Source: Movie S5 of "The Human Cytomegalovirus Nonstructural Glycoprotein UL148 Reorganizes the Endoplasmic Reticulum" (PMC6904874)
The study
UL148 is a viral glycoprotein that resides in the endoplasmic reticulum (ER) and was already known to trigger the unfolded protein response. The authors express it alone in uninfected cells, or during infection, and examine the ER and the role of stress signalling.

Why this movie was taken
It is the ISRIB arm of a live-imaging drug experiment; companion movies show DMSO vehicle and a PERK inhibitor. The cells are human ARPE-19 retinal pigment epithelial cells (i148GFP) carrying a doxycycline-inducible UL148-GFP fusion, induced with 100 ng/ml doxycycline in 200 nM ISRIB, a small molecule that counteracts the translational effects of eIF2α phosphorylation in the integrated stress response. Single panel; green is UL148-GFP, with no other marker. 60x oil objective. The caption gives 2 to 19 h after doxycycline; the printed acquisition clock runs from about 3 h 27 min to 18 h 02 min in the usable frames, about 5 min apart (inferred). How the clock relates to doxycycline addition is not stated. Scale bar 50 µm.

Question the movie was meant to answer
How are the level and distribution of UL148-GFP within cells over time when ISRIB is present?

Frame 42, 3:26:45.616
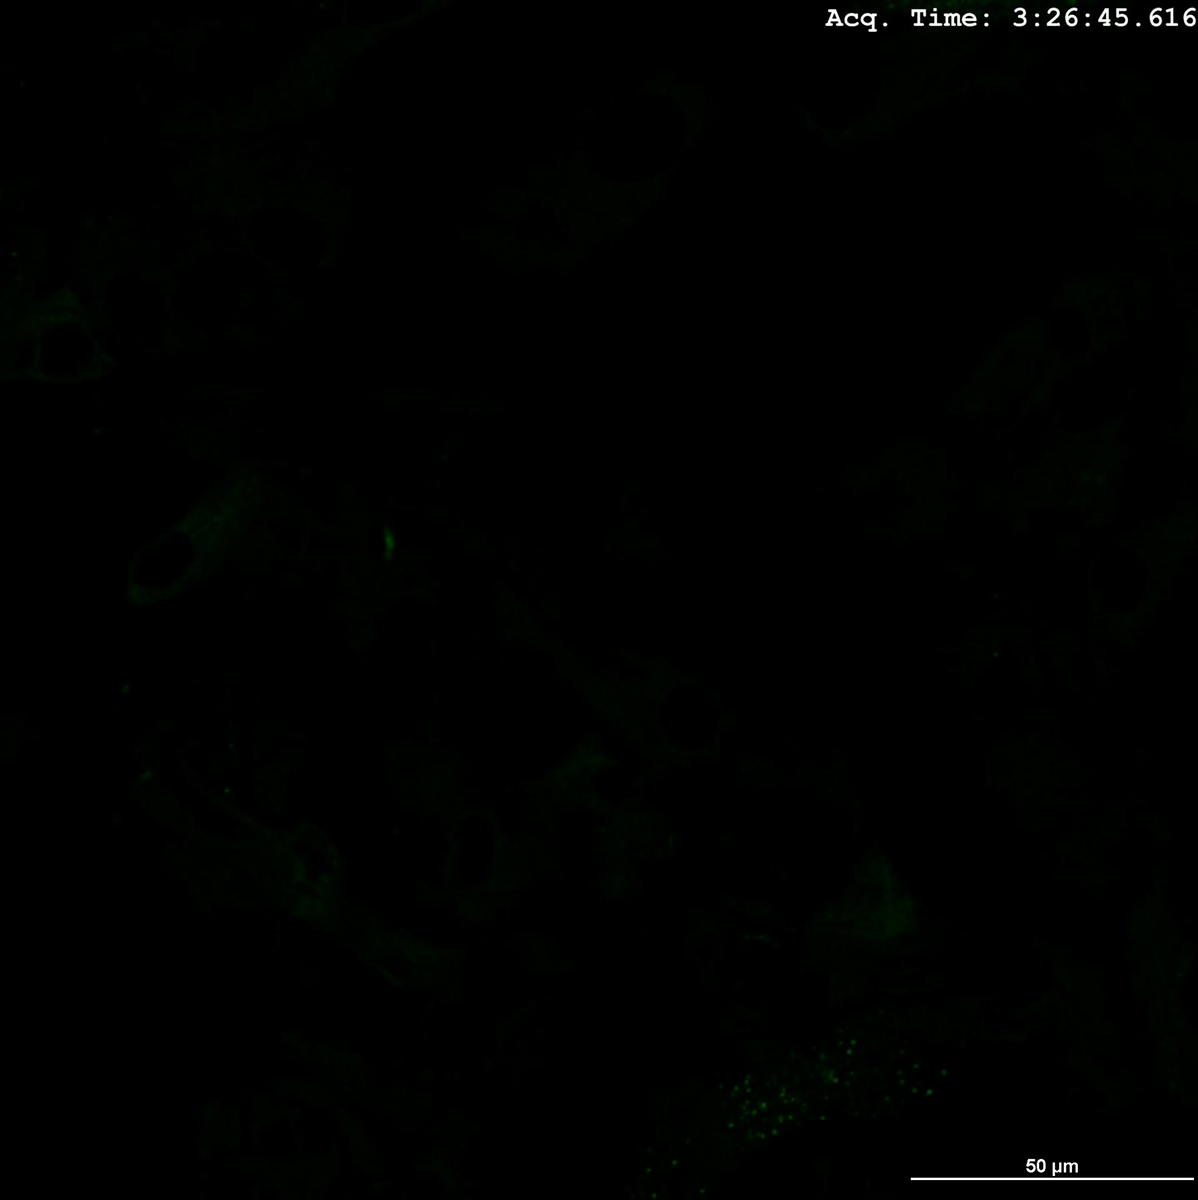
These retinal pigment epithelial cells are starting to make UL148-GFP, and so far it spreads through the ER at very low levels. Doxycycline switches on the transgene, ribosomes feed the glycoprotein into the ER, and it stays there as a resident. From earlier work, UL148 triggers the unfolded protein response. One of that response's sensors, PERK, phosphorylates eIF2α, which inhibits the exchange factor eIF2B and slows most translation initiation. ISRIB stabilises active eIF2B [PMC4426669], so protein synthesis should continue even when PERK is active. The movie therefore asks how much UL148 accumulates, and how it is arranged in the ER, when that brake is weakened.

The diffuse signal is absent at the start of the recording, emerges at about 2 h 30 min on the clock, and at 3 h 27 min is still barely detectable without brightening. Most visible cells show diffuse cytoplasmic UL148-GFP around a dark nucleus, some with a faint rim, as expected for ER continuous with the nuclear envelope; compression blocks hide any finer network. Expression already differs between cells, probably through uneven induction. One cell holds many small bright puncta, and another spot is a short bright streak. Both were there from the first minutes, before any diffuse UL148-GFP, so they are most likely autofluorescent lysosomes, lipofuscin or debris and not early UL148 clusters. Large-scale ER reorganisation is not evident in most cells, and ISRIB's effect cannot be judged from this frame alone.

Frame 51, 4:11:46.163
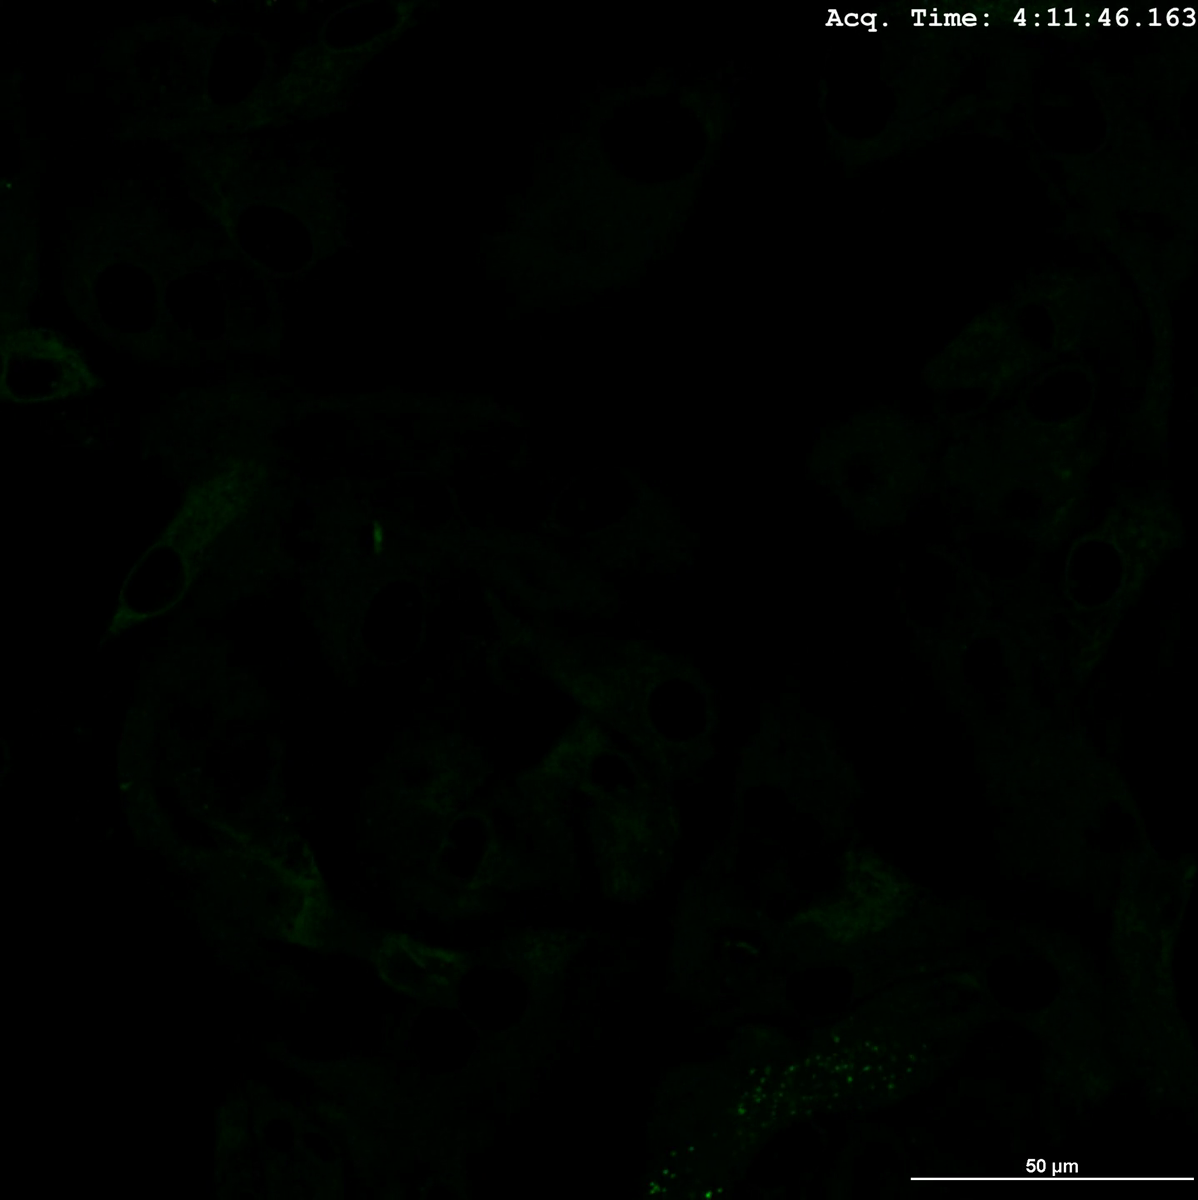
Across the monolayer, the cells are now adding UL148-GFP to the ER faster than they lose it. At equal brightening, the signal climbs steadily over these 45 minutes, and cells that were near-invisible now show filled cytoplasm and thin nuclear rims, as expected for a glycoprotein spreading through continuous ER and nuclear envelope. GFP must fold and mature before it glows, so this rise probably reflects synthesis begun somewhat earlier.

The strongest expressers stay ahead, so cells still differ in their induction or output. A few concentrate signal beside the nucleus in dense patches or short streaks. Crowded ER or thicker cytoplasm could explain these, so they are not yet evidence of reorganisation.

In the speckled cell, the puncta hardly brighten while the surrounding cytoplasm does. That favours pre-existing autofluorescent granules over growing UL148 clusters. Continued accumulation is compatible with translation being maintained under ISRIB, but the movie cannot show whether PERK is active yet.

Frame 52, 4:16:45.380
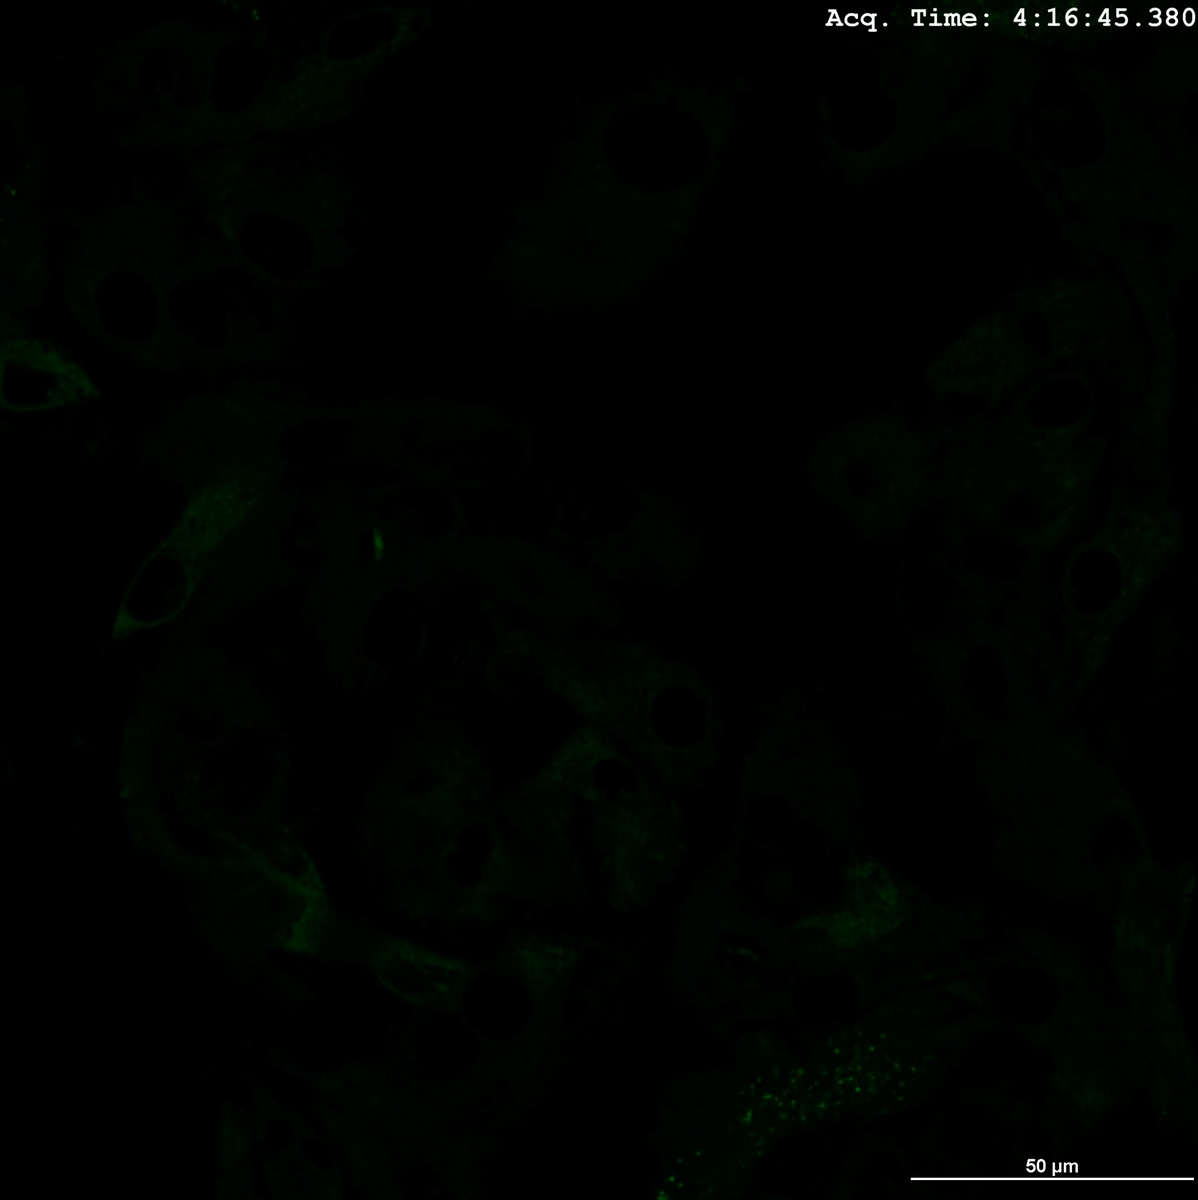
The cells keep adding UL148-GFP to the ER, and even five minutes is enough to register it: the field-wide signal rises by about 6%, on the same smooth upward course as the intervals around it. No single cell changes enough to stand out by eye. Nuclei stay dark, and no cell visibly rearranges its ER, so this is steady accumulation into an unchanged compartment.

The dense perinuclear patch and the short streaks remain in the same cells with similar shapes, so they last at least minutes and are not momentary noise. Persistence alone does not distinguish locally crowded ER from early UL148-rich structures.

In the speckled cell, the puncta stay separate and similarly bright, although their detailed pattern shifts a little. That would suit mobile lysosome-like granules better than merging UL148 clusters, but small focus changes could also alter the pattern. ISRIB's effect remains unresolved over this interval.

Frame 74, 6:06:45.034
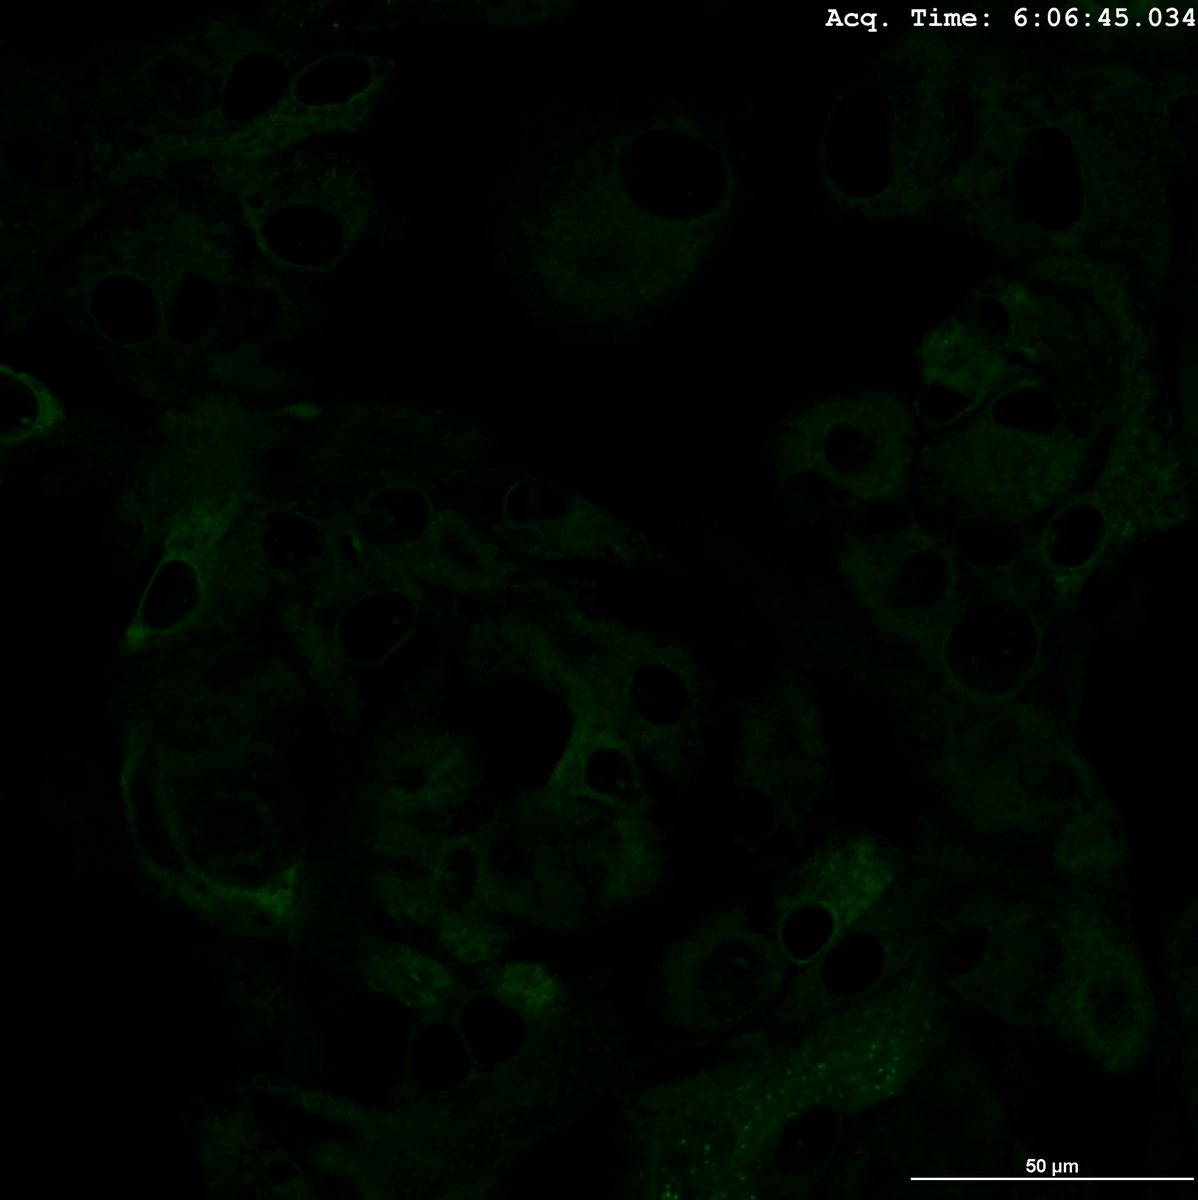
UL148-GFP keeps building up in the ER across the monolayer, and synthesis still outpaces loss. The rise is gradual over these 110 minutes, without an obvious pause. Nuclear rims that were barely traceable are now clear around many dark nuclei, as expected if the glycoprotein spreads through ER continuous with the nuclear envelope. Continued output fits translation being maintained under ISRIB, but this arm alone cannot show that the drug is responsible.

Distribution is becoming less even in some cells. The dense patch beside one nucleus brightens and looks mottled, and a neighbouring cell builds a similar compact juxtanuclear patch, most distinctly near the end. These could be UL148-rich ER beginning to cluster, or simply thick, crowded ER; most cells remain diffuse.

In the speckled cell, cytoplasmic signal rises while the puncta become less prominent, further favouring pre-existing granules. The brightest isolated streak also fades, so it was probably not a growing UL148 deposit, though it may have left focus.

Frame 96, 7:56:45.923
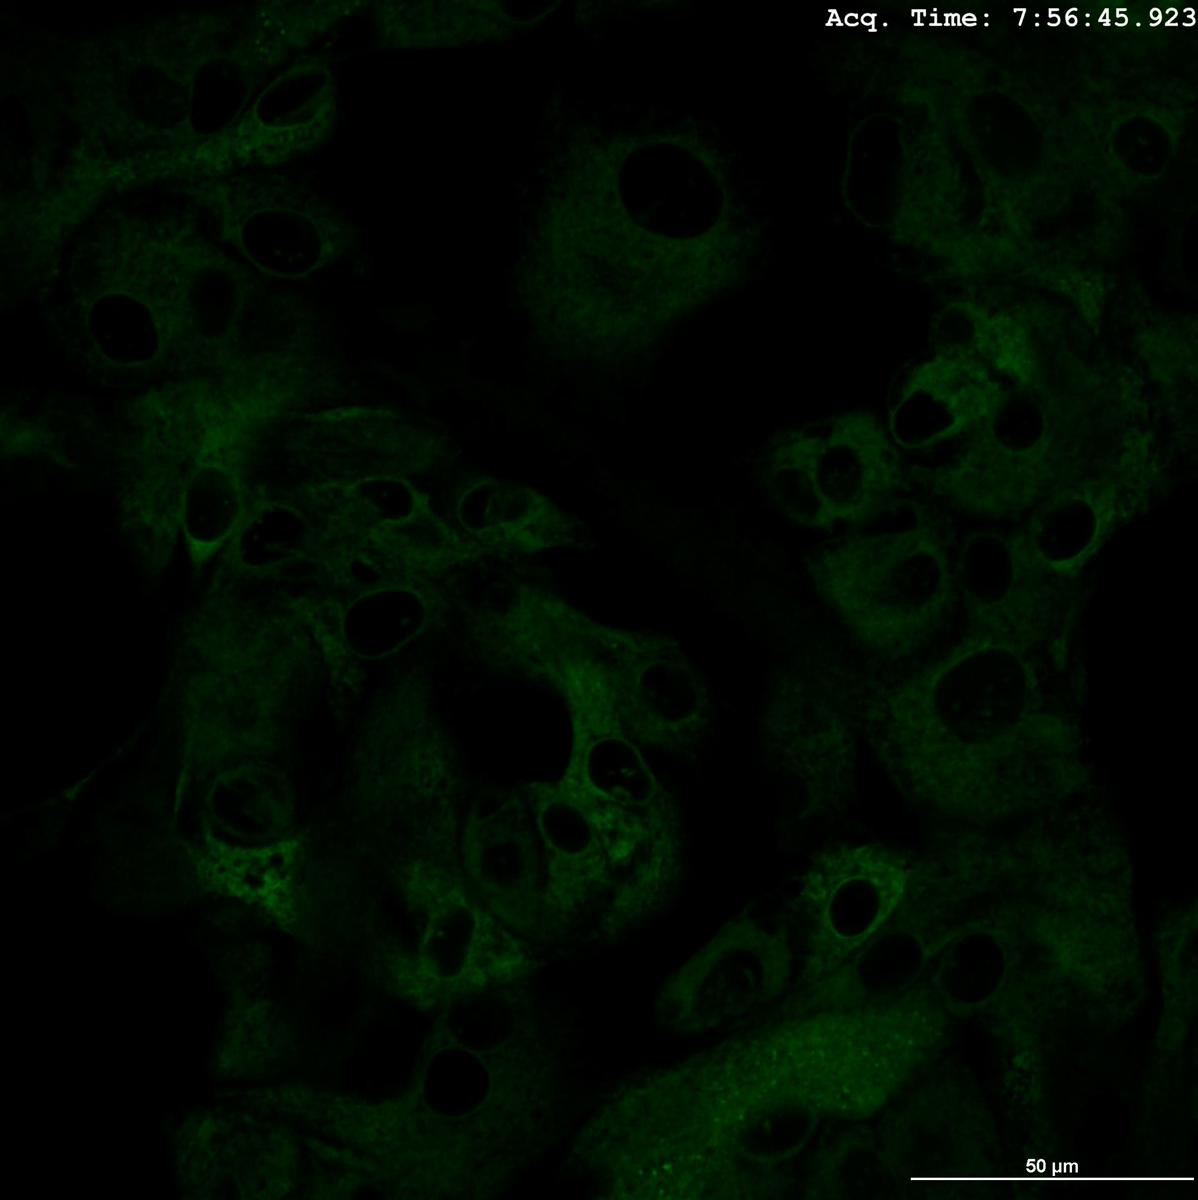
The cells continue to fill their ER with UL148-GFP, and accumulation still exceeds loss. Cytoplasmic signal rises gradually in most of them, including the large isolated cell and the speckled cell, whose diffuse signal now largely masks its puncta. This fits sustained translation under ISRIB, without showing that the drug is the cause.

In several strong expressers the ER becomes coarser, with brighter strands and patches around dark, rounded gaps. The gaps are probably vacuoles, lipid droplets or other organelles that exclude ER. Swollen ER is possible too, because a membrane-bound reporter could leave its lumen dark. Large, stable UL148 clusters are not evident.

The dense juxtanuclear patch changes as its cell's nucleus moves into that region, leaving mottled ER wrapped around the nucleus. The neighbouring compact patch loosens and spreads into a broader, uneven region. That weakens my earlier suggestion of nascent clustering and favours locally thick or crowded ER, reshaped as cells move.

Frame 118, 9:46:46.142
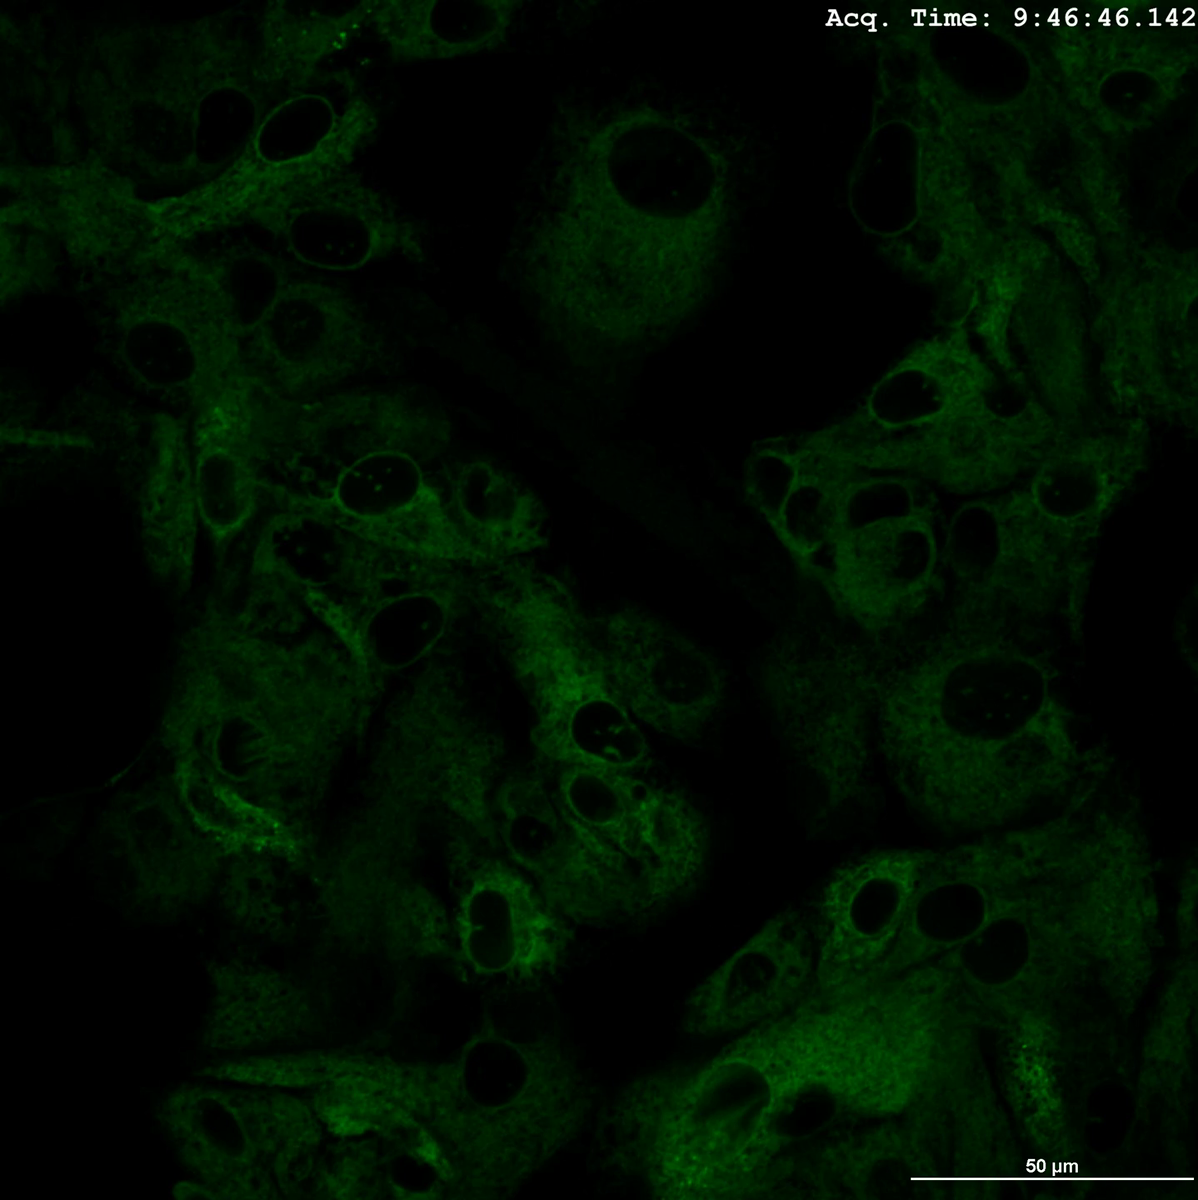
The cells keep accumulating UL148-GFP in the ER at a steady rate, without an obvious burst, and they also crawl and change shape enough to redistribute it. Cytoplasm and nuclear rims across much of the monolayer brighten by roughly a third in these 110 minutes. Small bright spots and folds inside several dark nuclei are easier to see; they are probably nuclear-envelope invaginations, which would carry an ER membrane protein inward.

Neighbours progressively close the dark gap between strong expressers. Below it, the cell with an indented nucleus draws its broad ER into a bright collar around that nucleus. The cell with rounded ER gaps becomes a narrow, streaky band and most gaps disappear, which argues against stable, progressive ER swelling there. Cell compression or a changed optical section could contribute to both. By the end that band is finely granular, with the first few distinct specks, which could be an early sign of clustering.

A granular strip strengthens beside the speckled cell and may be local UL148 clustering, though autofluorescent granules remain possible. Most cells still show diffuse or reticular ER, so under ISRIB the level has risen without widespread large clusters.

